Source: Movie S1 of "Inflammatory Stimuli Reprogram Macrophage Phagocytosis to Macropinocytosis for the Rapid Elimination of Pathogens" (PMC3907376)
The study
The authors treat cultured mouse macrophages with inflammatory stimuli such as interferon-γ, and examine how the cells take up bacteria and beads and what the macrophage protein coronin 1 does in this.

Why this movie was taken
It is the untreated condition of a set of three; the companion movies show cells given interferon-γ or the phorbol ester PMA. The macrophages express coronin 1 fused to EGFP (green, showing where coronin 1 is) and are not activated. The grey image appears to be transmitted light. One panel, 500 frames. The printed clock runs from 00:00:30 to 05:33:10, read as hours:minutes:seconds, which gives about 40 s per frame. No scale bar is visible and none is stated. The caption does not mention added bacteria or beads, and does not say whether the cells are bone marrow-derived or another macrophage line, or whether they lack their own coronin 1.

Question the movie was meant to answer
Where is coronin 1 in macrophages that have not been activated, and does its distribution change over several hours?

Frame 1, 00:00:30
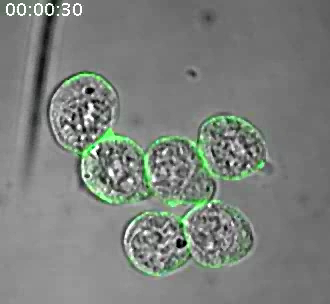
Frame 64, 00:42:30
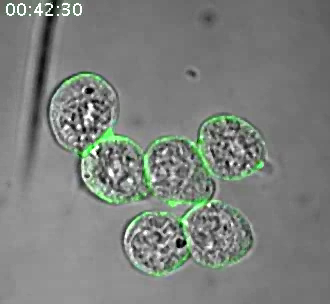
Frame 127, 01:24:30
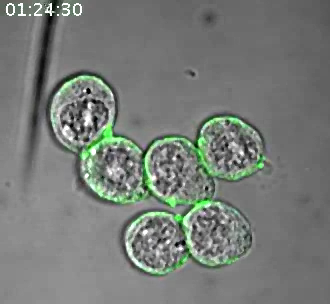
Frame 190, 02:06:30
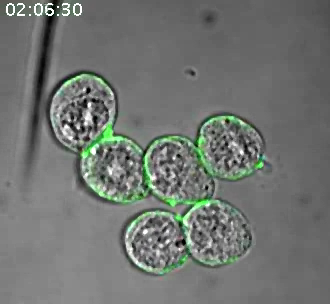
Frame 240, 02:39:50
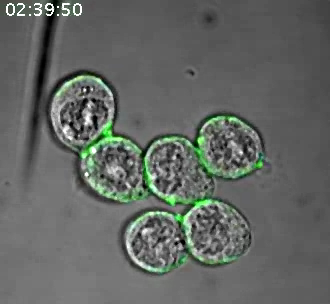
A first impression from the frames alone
Organelles barely move for tens of minutes, as if the cytoplasm were arrested. Seen: within stretches of stable focus (frames 1-86 and 143-229), the granule pattern inside the cells is almost the same from one sheet frame to the next, nearly an hour at a time. Inclusions keep their places for the whole movie. Established: live macrophages normally ruffle and shuttle vesicles within seconds to minutes. Inference: the cells may be ATP-depleted, cold, light-damaged, very poorly attached, or have an unusually gel-like cytoplasm. If so, the stable coronin 1 rim partly reflects a stalled cell and is a weak resting baseline. The reported redistribution in similarly still interferon-γ-treated cells argues against all of the set being dead.

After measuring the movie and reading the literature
Resting macrophages whose granules stand still for hours
In the untreated control movie, granules in all six macrophages are back in the same places, to about a pixel, when the microscope returns to the same focus 3.6 hours later, which suggests stalled rather than merely resting cells, although no test of whether they were alive exists.

What cannot be tested comes first. Nothing in the movie or the Methods passages I read says whether these cells were alive, warm or lightly lit, and there is no movie of healthy macrophages moving normally. The cause of the stillness is therefore inference.

The stillness itself is real. Video compression can fake it, so I compared independently coded keyframes: over 40 minutes of steady focus the internal texture of each cell keeps r 0.96-0.99, against 0.11 between different cells. Later the match decays, as if contents were mixing. But all six cells change together at refocusing, and when focus returns the old pattern returns. Between frames 81 and 404, about 3.6 hours, 78 of 78 patches in 6 of 6 cells are in place within 1.5 pixels; a control using the wrong contents passes 7 of 78. The outer cytoplasm agrees, so this is not only the nucleus.

The limits matter. When focal planes differ, the test fails even in S1: 1 of 6 cells passes for frames 16 and 496, and 0 of 6 for 106 and 376. Frames 407-500 have no later return to check. Whole-cell r alone cannot exclude 1-pixel shifts (13 of 72 simulated trials reached 0.93), and fast jiggling back to the same spot would be missed.

The companions agree over shorter spans: 8 of 8 interferon-gamma cells for up to 102 minutes, and 10 of 10 PMA cells for 45 minutes (9 of 10 at 62). Their early and late frames never share a focal plane, so whole-movie stillness is untestable there.

The likeliest reading, about 70%, is an arrested state: light damage, energy loss, death or fixation. Similar freezing follows fixation or UV in HeLa cells, and energy depletion slows vesicles in Jurkat cells. Quiet living cells remain possible (20%). If arrest is right, a steady coronin 1 rim in S1 is a weak resting baseline. 

In the companions the inner share of green drops at some refocusings, and green more than doubles within frames 195-199 of the interferon movie; yet it also rises while granules hold. So some redistribution may be real. The paper counts fixed, stained cells for its main claim, which this does not refute.

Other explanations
(a) Living, quiescent, unspread cells with caged organelles: about 20%. For: unstimulated round cells; Teflon-coated slides are used for staining, use for movies not stated. Against: 78 of 78 patches in place after 3.6 h. Not excluded. (b) Printed times not real hours: about 5%. The last two fields of the labels shown stay below 60, as minutes and seconds do, and focus was reset several times; but no Methods text confirms the interval. (c) Compression or repeated frames: about 2%. No identical frames; keyframes compared; the pattern changes with focus then returns. (d) Live cells with a gel-like interior in which coronin 1 still moves: about 3%; companion data only, confounded by brightness steps. (e) Stillness of the nucleus only: rejected by the outer ring in 6 of 6 cells. Real slow mixing instead of focus drift: rejected for frames 81-404, not tested for 407-500.

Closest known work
Nearest opened: PMC6458150 (passages): HeLa cells; fixation removes nearly all internal motion, continuous UV leads to a low-motion state with fixed chromatin pattern. Same: frozen internal pattern. Differs: deliberate UV or fixative, nanoscale signal, minutes. PMC7514293 (passages): ATP-depleted Jurkat cells, label-free vesicles, reduced but not absent motion at 0.3-3 s lags. PMC6049072 (passages): coronin 1 review citing the source result; nothing on arrest in those passages. Not opened, search text only: PMC6316806 (lysosome movement halts after pulsed fields), PMC8718804 (blue light alters PC3 motility). PMC3907376: source, opened. What is left as new: only that this untreated control, and its companions over shorter spans, show such stillness; the kind of state is known.

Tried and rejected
Compression freezing: rejected. Nucleus only: rejected. Claim in my first draft that 1 px shifts would bring r below 0.90: wrong for single cells, 13 of 72 trials reached 0.93; withdrawn. Claim of stillness through the whole of each movie: withdrawn, since unmatched-focus pairs fail and texture r in companions falls to about 0.35 between early and late frames. Companion green shift as focus alone: not established. Inner/whole green falls at some resets (0.46 to 0.19 from frame 95 to 101; 0.47 to 0.36 from 193 to 199) and whole-cell green goes 11.1, 24.0, 30.2 at frames 195, 197, 199, yet the ratio also rises at matched focus. Moving-surface-tag control in the PMA movie: r 0.57 v 0.80 in the interior at 0.5 min, but 0.34 v 0.36 at 30 min, so it does not discriminate at long lags. First PMA green matrix ran out of memory and was redone. B granule tracking failed.

